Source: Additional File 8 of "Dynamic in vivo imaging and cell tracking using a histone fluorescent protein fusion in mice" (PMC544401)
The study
The authors made mouse embryonic stem cells and a mouse strain carrying CAG::H2B-EGFP, human histone H2B fused to green fluorescent protein under a promoter designed for constitutive expression. They evaluate it as a chromatin label for live imaging of cells, embryos and adult organs.

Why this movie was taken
It is one of several time-lapse tests using different microscopes. A whole, unfixed, gastrulation-stage postimplantation embryo, hemizygous (Tg/+) and otherwise not described as mutant or treated, was cultured on the microscope stage. Green reports H2B-EGFP, so it marks nuclei and chromosomes. There is one panel. The related figure stills are rendered two-photon stacks spanning 40 min, with visceral endoderm and epiblast in the field and the primitive streak out of view to the right; these tissues are not labelled in the movie frames. It is unsure whether the movie has exactly the same view, processing and duration. Frame interval is not given; playback is 6 frames per second. No clock or scale bar is visible in the supplied frames.

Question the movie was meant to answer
What do individual labelled nuclei do over time in a living gastrulating embryo, and how well can they be followed between frames?

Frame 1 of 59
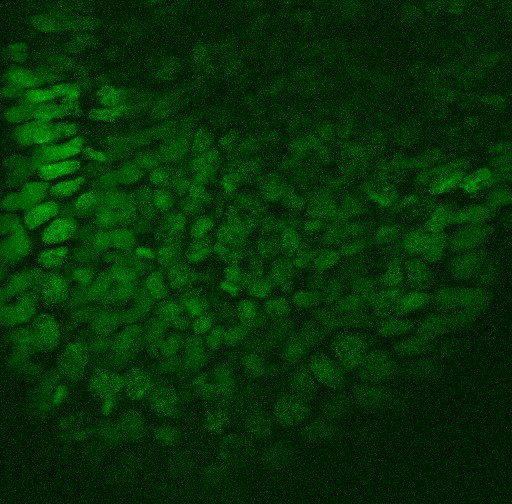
This is a living, gastrulation-stage mouse embryo in which H2B-EGFP is built into nucleosomes, so each cell reveals its chromatin while its cytoplasm and membranes stay dark. At this stage the epiblast is a fast-cycling, pseudostratified epithelium that will form the body, and the visceral endoderm covers it as a thinner outer epithelium. In epiblast, nuclei are known to travel along the apical-basal axis with the cell cycle and divide near the cavity-facing surface. Because H2B stays on DNA through mitosis, the label can reveal condensation, alignment and separation of chromosomes; the test is whether single nuclei can be followed through this in crowded tissue.

Most cells are now in interphase, with smooth oval nuclei. Along one flank, nuclei are elongated and stacked side by side, as expected of tall, tightly packed epithelial cells; toward the middle they are smaller and rounder, and many near the lower margin are larger and more widely spaced, possibly visceral endoderm. A few compact, bright bars, including one just inward of the stacked row, could be metaphase plates seen edge-on, but pyknotic or flattened nuclei would look similar. Dimmer regions may simply lie deeper, so brightness cannot be read as expression level.

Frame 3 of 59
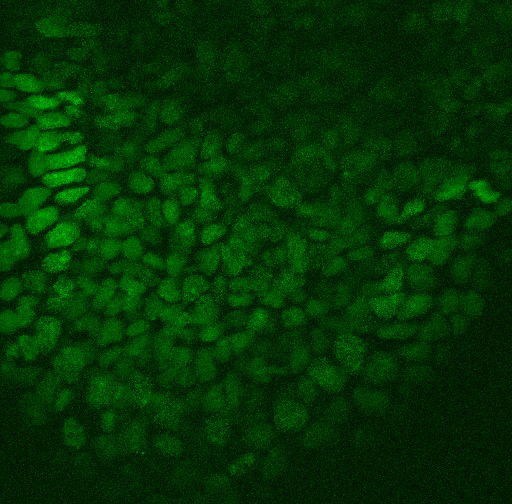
The epithelium is holding together as a sheet: tall cells along the flank keep their neighbours, and their elongated nuclei can be matched one by one while the row shifts slightly as a unit. That shared movement is more likely embryo settling or drift than cell migration. Deeper in the crowded middle, many nuclei become more distinct, but matching them is less certain because the first frame was smeared, probably by motion, and the sampled depth may have changed.

The compact bars inward of the row do not behave as clear metaphase plates. One fades and another is replaced by a broader, dimmer oval, with no pair of separating chromosome sets visible; a changed focal plane explains this as well as decondensation, so the mitotic reading is weaker. On the opposite flank, one nucleus stays bright and now looks compact and bent. Its chromatin may be condensed for division or death, but two later views cannot decide which.

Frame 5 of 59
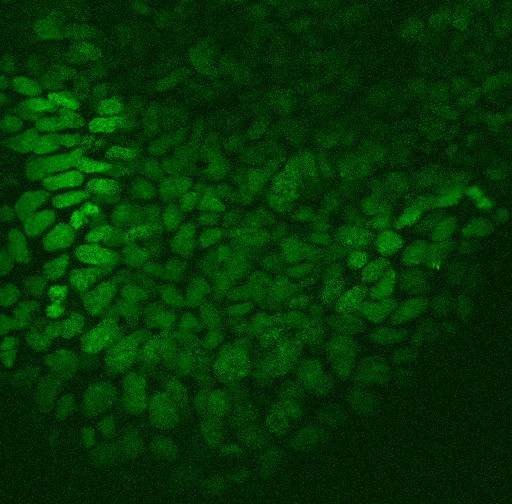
Epiblast-like cells in the flank row keep their order, and most of their elongated nuclei can still be matched. Just inward of them, a second tier of equally bright nuclei appears within two frames. Cells could not plausibly divide or migrate into place all at once without visible intermediates, so the optical section has probably moved through the curved, multilayered epithelium. The middle also becomes hard to match, which limits tracking there.

Near the lower end of this row, two chromatin masses become brighter and more compact, joined by a narrow bridge. They could be sister chromosome sets late in division, but they do not move farther apart, and no preceding plate is clear, so a fragmenting, dying nucleus or two overlapping nuclei remain possible. A second lobed clump higher along the row is equally ambiguous. On the opposite flank, the bent nucleus stays compact without dividing, beside other slender nuclei, so it may simply belong to a flattened cell.

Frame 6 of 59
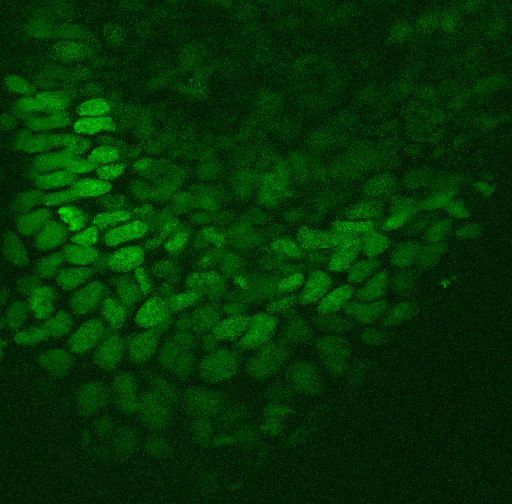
The two flanks now look like parts of one curved, cup-like epithelium: brighter nuclei run from the stacked row, around the lower side, to the opposite flank, while the tissue between them dims. That fits a cup-shaped epiblast cut at a new depth. Both flanks also shift together, so drift and refocusing explain the change better than cell rearrangement. Row neighbours can still be matched, but many central nuclei cannot.

The bridged pair does not separate. Near its expected position is one broader, dimmer oval with a dark centre, which weakens my late-division reading; a tilted ring of prometaphase chromosomes cut at two depths could give both shapes, as could a different nucleus. The lobed clump higher up is now a dense, ragged, oblique band, making aligning mitotic chromosomes somewhat more plausible, although a dying nucleus is not excluded. A narrow bar farther inward could be a metaphase plate seen edge-on, or a slice through a thin nucleus.

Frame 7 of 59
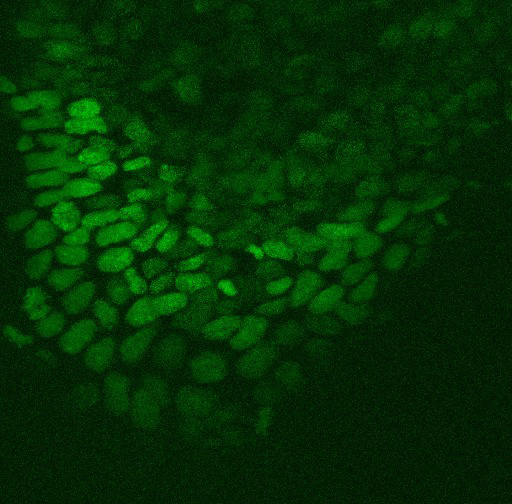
The cell whose chromatin formed a ragged oblique band is the best mitotic candidate so far: in the same place among its neighbours it is now a round, coarse-textured mass with a scalloped edge and darker interior. Condensed chromosomes in prometaphase, or a metaphase plate now seen more face-on, would look like this. A dying nucleus seems less likely, since it would probably shrink into dense fragments. No sister sets separate, so the direction of progress is unknown. The ring-like nucleus lower down also keeps its dark centre and lobed edge, which favours a chromosome ring over a chance overlap, while the inward bar broadens into a knobbed oblong, weakening my metaphase-plate reading.

Inner cells on both sides sharpen together while lower ones dim, and both flanks shift the same way, so the section or embryo has moved again. Most flank nuclei can still be followed; central ones remain uncertain.

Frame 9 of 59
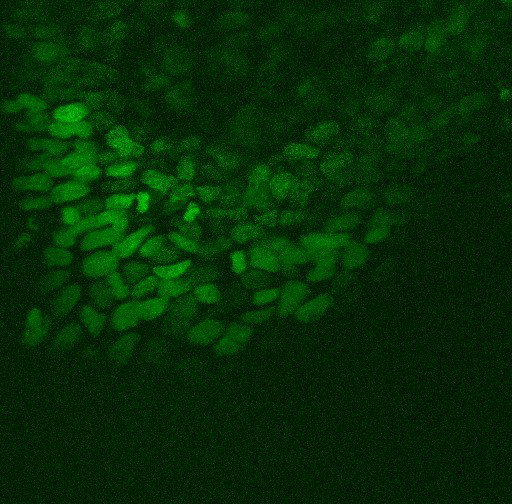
The embryo is now being sampled through a different level of its curved wall. The large, widely spaced nuclei around the lower tip dim together and then vanish, while inner nuclei sharpen; a loss this synchronous points to a moving section or a shifting embryo, not cell death or migration.

My best mitotic candidate is probably in anaphase, although the moving section hides part of it. Its coarse, round chromatin mass gives way to two bodies on opposite sides of where it lay: a bright, compact block toward the inside of the wall and a dimmer, ragged piece toward the outside. One frame later they lie about half again as far apart, and the outer piece has almost faded. A spindle pulling sister sets would do this. The block touches the tip of an interphase nucleus at first but then stands apart from it, so a fold of that nucleus is less likely.

Deeper in the tissue, short, compact chromatin bars lie in two facing pairs, each bar roughly broadside to its partner across a dark gap. One bar has already broadened into a dimmer oval. These are probably sister sets in late anaphase or telophase rather than metaphase plates, although the splitting itself was not recorded. If this inner side faces the cavity, their position fits the apical divisions known in epiblast.

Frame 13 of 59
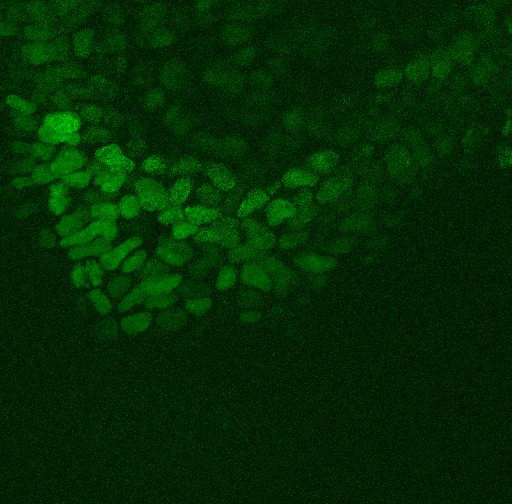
Epiblast-like cells are now both leaving and entering mitosis. Deeper in the tissue, the facing bars shorten and broaden stepwise into dimmer, smoother ovals, as chromosomes do when they decondense inside re-forming nuclei in telophase. The pair nearest the stacked row also moves about a fifth farther apart, which fits two sisters; the other pair keeps its spacing. The drifting section could add to the dimming, but less easily explains such similar progressions.

In the row, one cell passes from interphase to a probable metaphase within three frames. Its smooth oval nucleus turns coarse and notched, opens into a lobed ring, then narrows to a ragged plate standing across the long axes of its neighbours. Chromosomes condensing, losing the nuclear envelope and being aligned by the spindle would follow this order.

Lower on the outer margin, a second large, smooth nucleus develops coarse strands and dark gaps, then becomes two ragged, adjoining clumps. This is probably nuclear envelope breakdown and a prometaphase chromosome ring cut through its hollow centre; anaphase is less likely without an intervening plate.

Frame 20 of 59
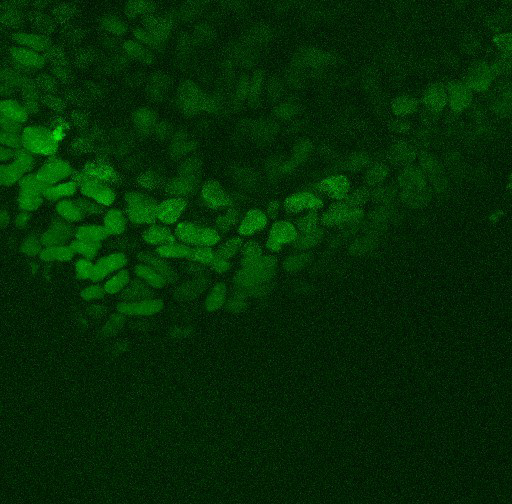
Cells on the outer side of the stacked row now go through anaphase. The plate in the row splits within one frame into two compact chromatin sets on either side of its position, and a frame later they lie farther apart. The outer set is only a dim sliver near the edge of the section, while the inner one relaxes into a smooth oval, as in telophase. Spindle pulling explains this opposed movement; drift would carry both sets the same way.

At the outer margin, the two ragged clumps become a narrow, uneven bar, which supports my ring reading: the chromosomes probably aligned into a plate. Next, a single compact piece lies inward of it and rounds into a small oval, probably one daughter, with its sister unseen. Close by, a mottled nucleus opens into a ring, tightens into a curved plate, then gives way to a bright block with a faint piece opposite, probably another anaphase. The two pairs separate across the wall, along the long axes of neighbouring nuclei. Steeply oriented divisions are common in E6.5 epiblast [PMC3704669], but these cells' layer is not established.

On the inner margin, another cell enters mitosis: its bright nucleus resolves into coarse threads, loses its round outline and becomes a ragged, curved clump. By the end a small bright piece and faint speckle remain, so part of it may lie outside the section.

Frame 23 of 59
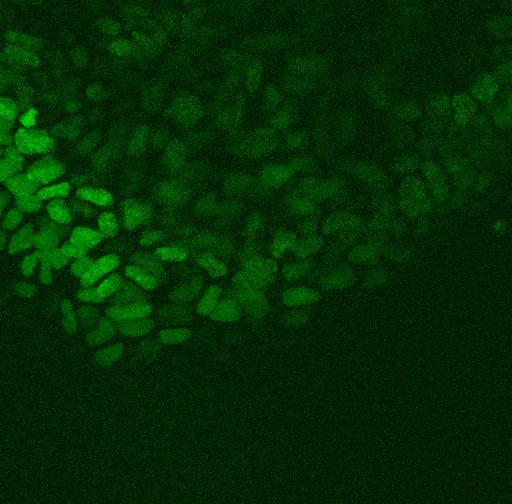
The epithelium is again being sampled at a different level. Nuclei along the inner margin dim together, while smooth, slender nuclei come into view beyond the former outer edge, including two narrow ones at the flank that sharpen gradually. Cells could not divide or migrate this coordinately in three frames. The newly exposed outer nuclei may belong to visceral endoderm, but shape alone does not settle that.

The cell that was entering mitosis on the inner margin keeps its chromosomes condensed. The bright remnant persists beside the large neighbouring nucleus, loses its surrounding speckle and becomes a compact, angular block. Chromosomes gathering toward a metaphase plate could look like this, as could part of a plate cut by the section or a dying cell's condensed fragment; no sister sets separate.

Farther around the inner margin, a smooth nucleus becomes notched and ragged, then dims into an arch. It may be in prometaphase, but its fading with its neighbours makes a grazing section at least as likely.

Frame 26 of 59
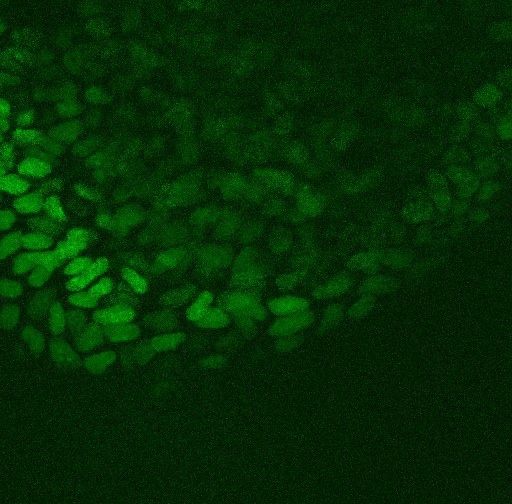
The embryo is still passing through the optical section, with no division completed in view. Along the inner margin, several bright nuclei shrink to slivers or dim ovals over successive frames, while smooth new nuclei sharpen gradually all around the outer rim. Those that stay in view shift together and keep their neighbours, so drift and a changing cut through the curved wall explain this better than growth or migration. Some newly exposed nuclei lie lengthwise along the surface, as flattened visceral endoderm would, but this remains tentative.

The compact chromatin block on the inner margin fades along with its large neighbour, without splitting into sister sets. Its metaphase reading therefore stays unresolved.

In the flank row, a broad bright mass resolves into parallel, smooth ovals. They look like stacked interphase nuclei rather than separating chromosomes, since the chromatin is not condensed and the main dark gap was already there and barely widens. The branched shape beside them is probably several touching or overlapping nuclei, which shows how crowding limits tracking.

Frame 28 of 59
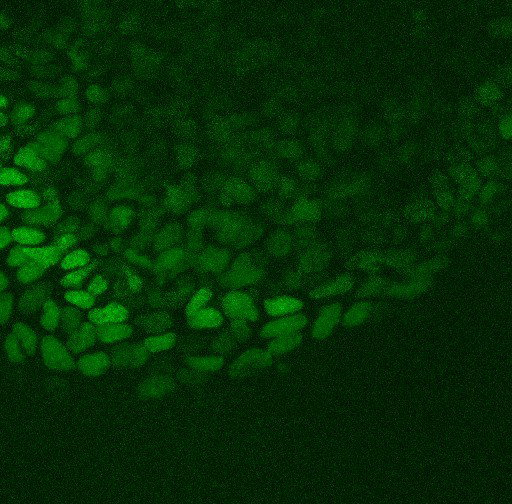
The flank cells remain in interphase for the most part, and the stack I read as neighbouring interphase nuclei holds up. Its ovals stay smooth and keep their order while the dark gaps between them widen, but this happens because one nucleus thins to a tapered tail at its inner end and another shortens, not because condensed sister sets move apart. A rod-shaped nucleus just inward likewise narrows to a sliver over the interval. Meanwhile, broad smooth nuclei keep emerging along the outer rim, so the section is probably still moving outward through the curved wall. The V-shaped pair farther along the rim keeps its angle throughout, as two touching nuclei would.

One bright nucleus below the stack grows coarser and slightly notched without losing its outline. Its chromatin may be starting to condense for prophase, but a changed cut through patchy interphase chromatin is as likely. Here at the flank and rim, neighbour order allows frame-to-frame tracking; the dim interior still does not.

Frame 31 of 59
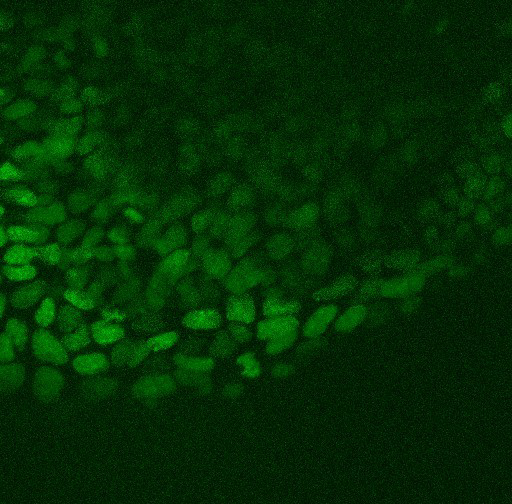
At least two cells appear to be entering mitosis at different depths of the wall, and a third probably begins anaphase. The nucleus below the stack, whose coarsening I left open, first becomes blocky, then breaks into ragged strands with dark gaps, which strengthens the prophase reading: its chromosomes have probably condensed and lost the nuclear envelope. Only a small speckled cluster remains at the end, so the section is probably leaving it too, while the smooth nucleus pressed against it stays intact.

At the outer rim, a dim, patchy oval becomes a frayed cluster and then a compact, bright, notched mass. A spindle gathering prometaphase chromosomes into a ring or forming plate would do this; a dying nucleus is less likely after the frayed stage. Its position suggests visceral endoderm, without proving it.

Deeper, a rounded nucleus condenses into a narrow bar that brightens, probably a metaphase plate seen edge-on. In the last frame a shorter bar lies to one side of its position and a similar-sized, dimmer body to the other. These may be sister sets just separated, although one frame cannot exclude a neighbouring nucleus. One arm of the V-shaped pair fades while the other persists, as expected of two separate nuclei at different depths.

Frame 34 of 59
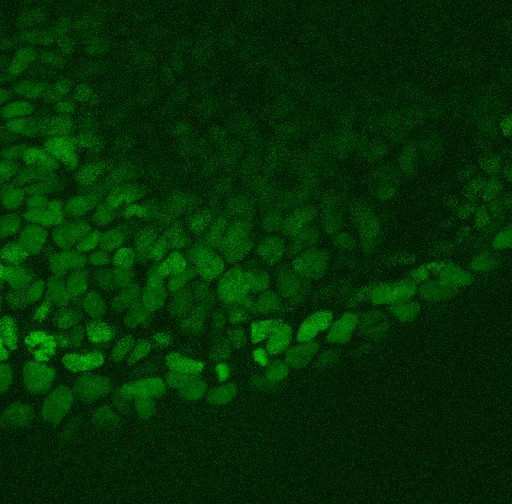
The cell at the outer rim divides in a clear metaphase-to-anaphase sequence. Its notched chromosome mass tightens into a narrow, ragged plate, and one frame later two compact sets lie on either side of where the plate was; by the next frame they are farther apart. Loss of sister cohesion and spindle pulling would produce this paired movement, while drift or a dying nucleus would not. The sets separate roughly along the rim, so both daughters probably stay in the outer layer; cytokinesis cannot be seen with a chromatin label.

The deeper cell is probably dividing too. The two bodies flanking its former plate become facing, nearly parallel bars, move apart over successive frames and then broaden, as sister sets do in anaphase and early telophase. One is dimmer and hard to separate from its neighbours, so this case is less certain.

Another cell enters mitosis near the lower flank: its smooth oval nucleus coarsens, then opens into a ragged ring with dark gaps, probably prophase to prometaphase. The speckled cluster beside the smooth nucleus below the stack disappears, so its outcome is lost. New outer nuclei show the section is still shifting.

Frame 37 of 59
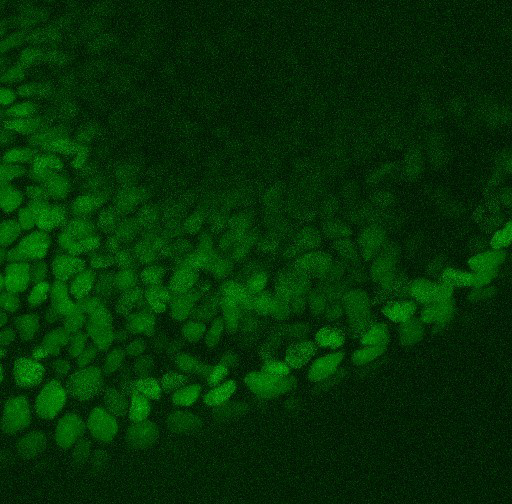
The rim cell that divided holds its two chromosome sets apart in late anaphase. They stay compact on either side of the former plate, widen their gap slightly over two frames and then level off, which supports the division reading. In the last frame the section jumps: one set remains near its place but dimmer, and the other can no longer be found, while a smooth interphase neighbour brightens beside its former position. Return to interphase is therefore not shown. Until then both sets stay near the outer rim, as their separation axis suggested.

The lower-flank cell moves from prometaphase toward metaphase. Its ragged chromosome ring collapses into a knobbed block within one frame, then a narrow, oblique band, probably as the spindle aligns the chromosomes into a plate seen edge-on. Only a small remnant is left next, with no sister pair, so its anaphase is missed.

Several neighbouring interphase nuclei also vanish or change outline in that last step while outer ones sharpen, so the section has jumped farther through the wall.

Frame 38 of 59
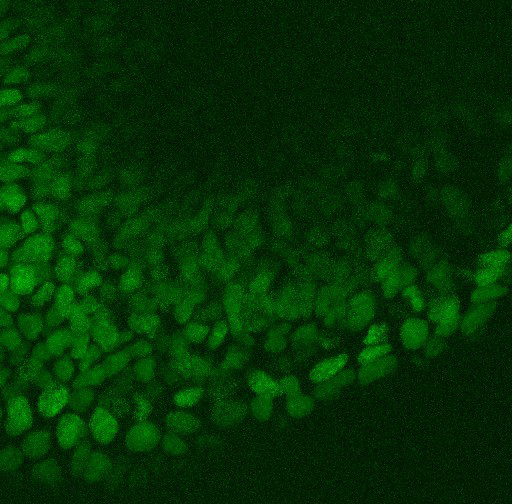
The embryo's curved wall is again being sampled at a new depth, and this single step shows no division advancing. The large interphase nuclei around the lower tip stay almost in place and keep their neighbours, while several nuclei just inside them fade to speckle and smooth, dim ones appear beyond the former rim. Sideways drift would have carried the stable nuclei along, so a shift in depth fits better than migration, and the loss of inner nuclei need not mean cell death.

Along the rim, elongated nuclei now lie in two tiers parallel to the surface, as expected of a flattened outer layer such as visceral endoderm, though shape alone cannot identify it. The two daughters I followed can no longer be picked out with confidence, so their return to interphase is not confirmed.

Just inside the rim, a compact, bent chromatin bar and a ragged, angular mass come into view. Either could be mitotic, but neither has a traceable earlier stage, and both could be oblique cuts through ordinary nuclei.

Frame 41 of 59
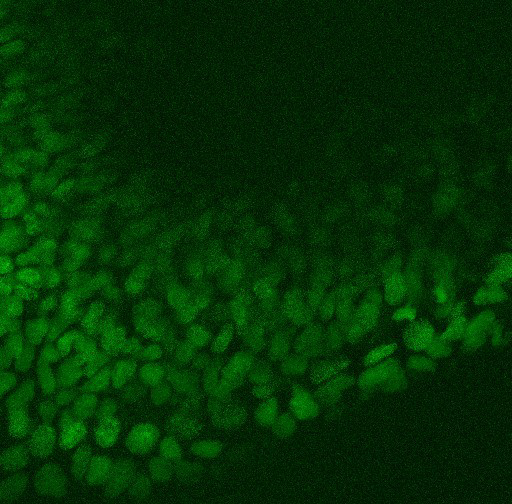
A cell just inside the rim completes the metaphase-to-anaphase transition, so the compact, bent bar I left open last time was a metaphase plate. It stays a narrow bar for one frame, then gives way to two bright, compact chromatin sets on either side of its position, which lie farther apart a frame later. Spindle pulling after loss of sister cohesion explains this paired movement; drift would carry both the same way. They separate roughly along the rim, so the daughters probably stay at a similar depth in the wall, though their layer is uncertain.

The ragged mass nearby only shrinks and fades, leaving its identity unresolved. Around the lower tip, some bright nuclei vanish while others emerge outside them, so the section is still moving outward. A persistent nucleus there turns coarse and mottled, as in early prophase, but keeps its outline and shrinks, so a grazing cut is as likely. On the flank, another mottled nucleus gives way to a smooth oval beside ragged speckle; prometaphase is possible, but overlapping nuclei could look the same.

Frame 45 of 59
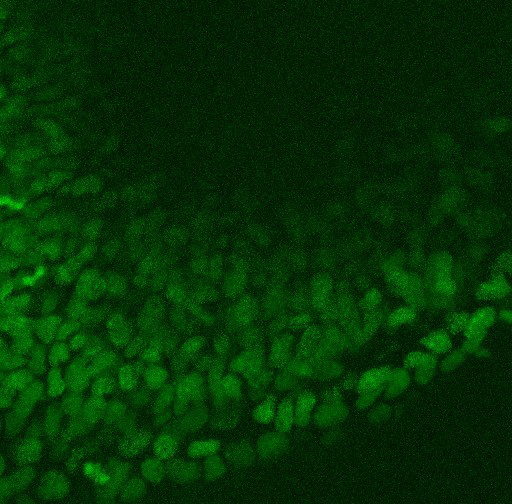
Three cells are assembling mitotic chromosomes. On the flank, the mottled nucleus I left open opens into a ragged ring, then scattered pieces with dark gaps, and within one frame is replaced by a narrow, bright, knobbed bar that persists. This is best read as prometaphase chromosomes drawn by the spindle into a metaphase plate seen edge-on, so overlapping nuclei no longer explain it. Higher on that flank, a coarse, rounded nucleus follows a similar course, though the field edge cuts it. At the lower tip, a large textured nucleus breaks into bright clumps, then tightens into a compact, knobbed mass, probably a forming plate. None has separated.

The cell that entered anaphase is now finishing mitosis: one daughter's chromatin broadens into a dimmer, smooth oval, as in telophase, while the other is hard to distinguish from its neighbours. The mottled nucleus at the tip simply fades, leaving its early-prophase reading unresolved, and new rim nuclei show that the section is still moving outward.

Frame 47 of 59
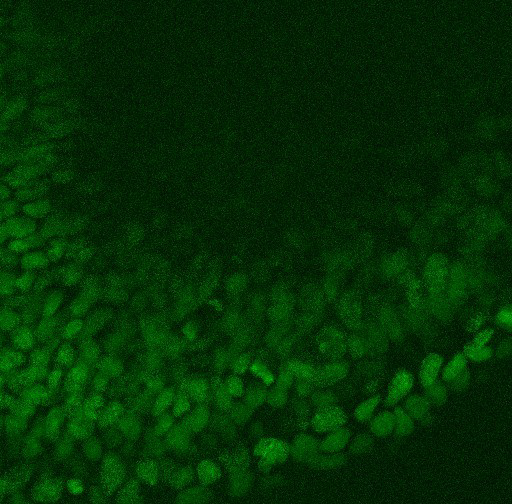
The section keeps moving outward through the wall, and none of the three chromosome plates I was following is seen to split. On the flank, both bars thin and dim together, then are gone along with neighbouring nuclei, so their anaphases are missed. At the lower tip, the knobbed mass becomes a dimmer, ragged oblong; the small compact block later seen nearby may be part of it, but with no partner it does not show anaphase.

Inward of the rim, another cell shows a compact, narrow bar that appears and then brightens in much the same place. It is probably a metaphase plate entering the section edge-on, although its earlier stages were not seen. At the rim, a smooth nucleus becomes mottled and notched in one step; prophase is possible, as is overlap with a neighbour.

Smooth nuclei sharpen outside the rim row, and an unlabelled gap continues to separate these cells from the inner tissue. That supports distinct outer and inner layers, probably visceral endoderm over epiblast.

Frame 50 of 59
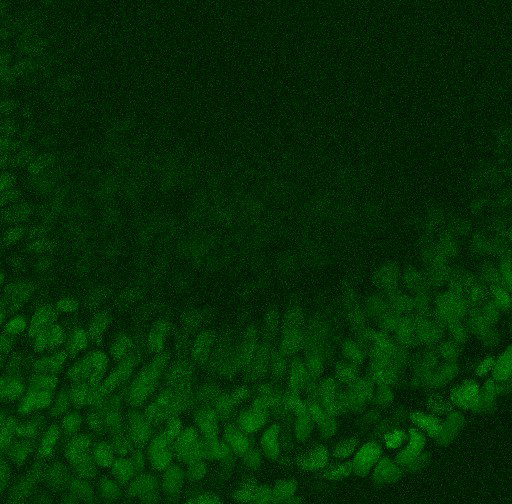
Several cells are in mitosis in both layers. Inward of the rim, the narrow bar I called a probable metaphase plate broadens, then gives way to two small chromatin pieces on opposite sides of its position, spaced roughly across its long axis. That is probably anaphase, though the pieces are unequal and both are gone a frame later.

At the rim, the mottled, notched nucleus breaks into bright clumps with dark gaps, then a ragged cluster. This favours prophase to prometaphase over overlap, but it is then lost. Farther along the rim, a smooth round nucleus develops a dark centre and becomes a smaller, brighter, notched mass beside the same curved neighbour, probably prometaphase; early death is not excluded. An inner nucleus likewise becomes a clumpy arch, then fades.

In the last step, flank and inner nuclei dim together while the rim shifts as a row, so the section has jumped again, cutting off these outcomes.

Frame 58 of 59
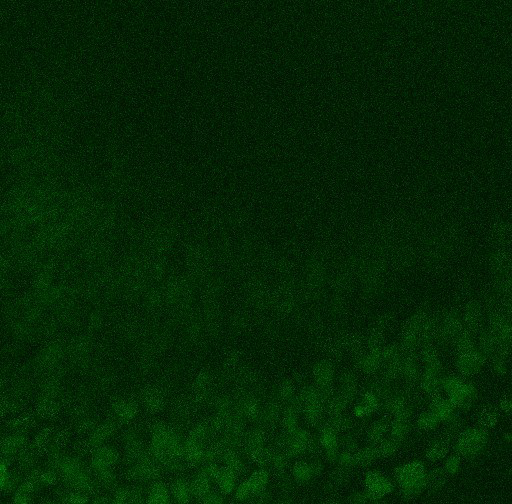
The embryo's wall is slipping out of the imaged volume: the rim row and the gap beneath it shift together toward the field's lower edge, while flank and inner nuclei fade into haze. Rim nuclei that stay in view dim as well, so photobleaching or imaging through more tissue may add to the shift; the loss does not show death or promoter shutdown.

The notched rim cell shrinks to a small remnant and is lost, leaving prometaphase or death unresolved. Next to it in the rim row, a smooth nucleus turns mottled, develops dark gaps and opens into a ragged ring, probably passing from prophase to prometaphase, before only a small piece remains in the section. Another round rim nucleus turns mottled and then fades, possibly early prophase or just a grazing cut.

Inward of the gap, one cell shows a bright lobed chromatin mass, then two unequal pieces, then a speckled cluster with a dark centre, and finally small remnants. The pieces never move steadily apart, so anaphase is unlikely; a prometaphase ring cut at changing depths or apoptotic fragmentation, known in epiblast, fits better. Tracking is now limited to a few distinctive nuclei.

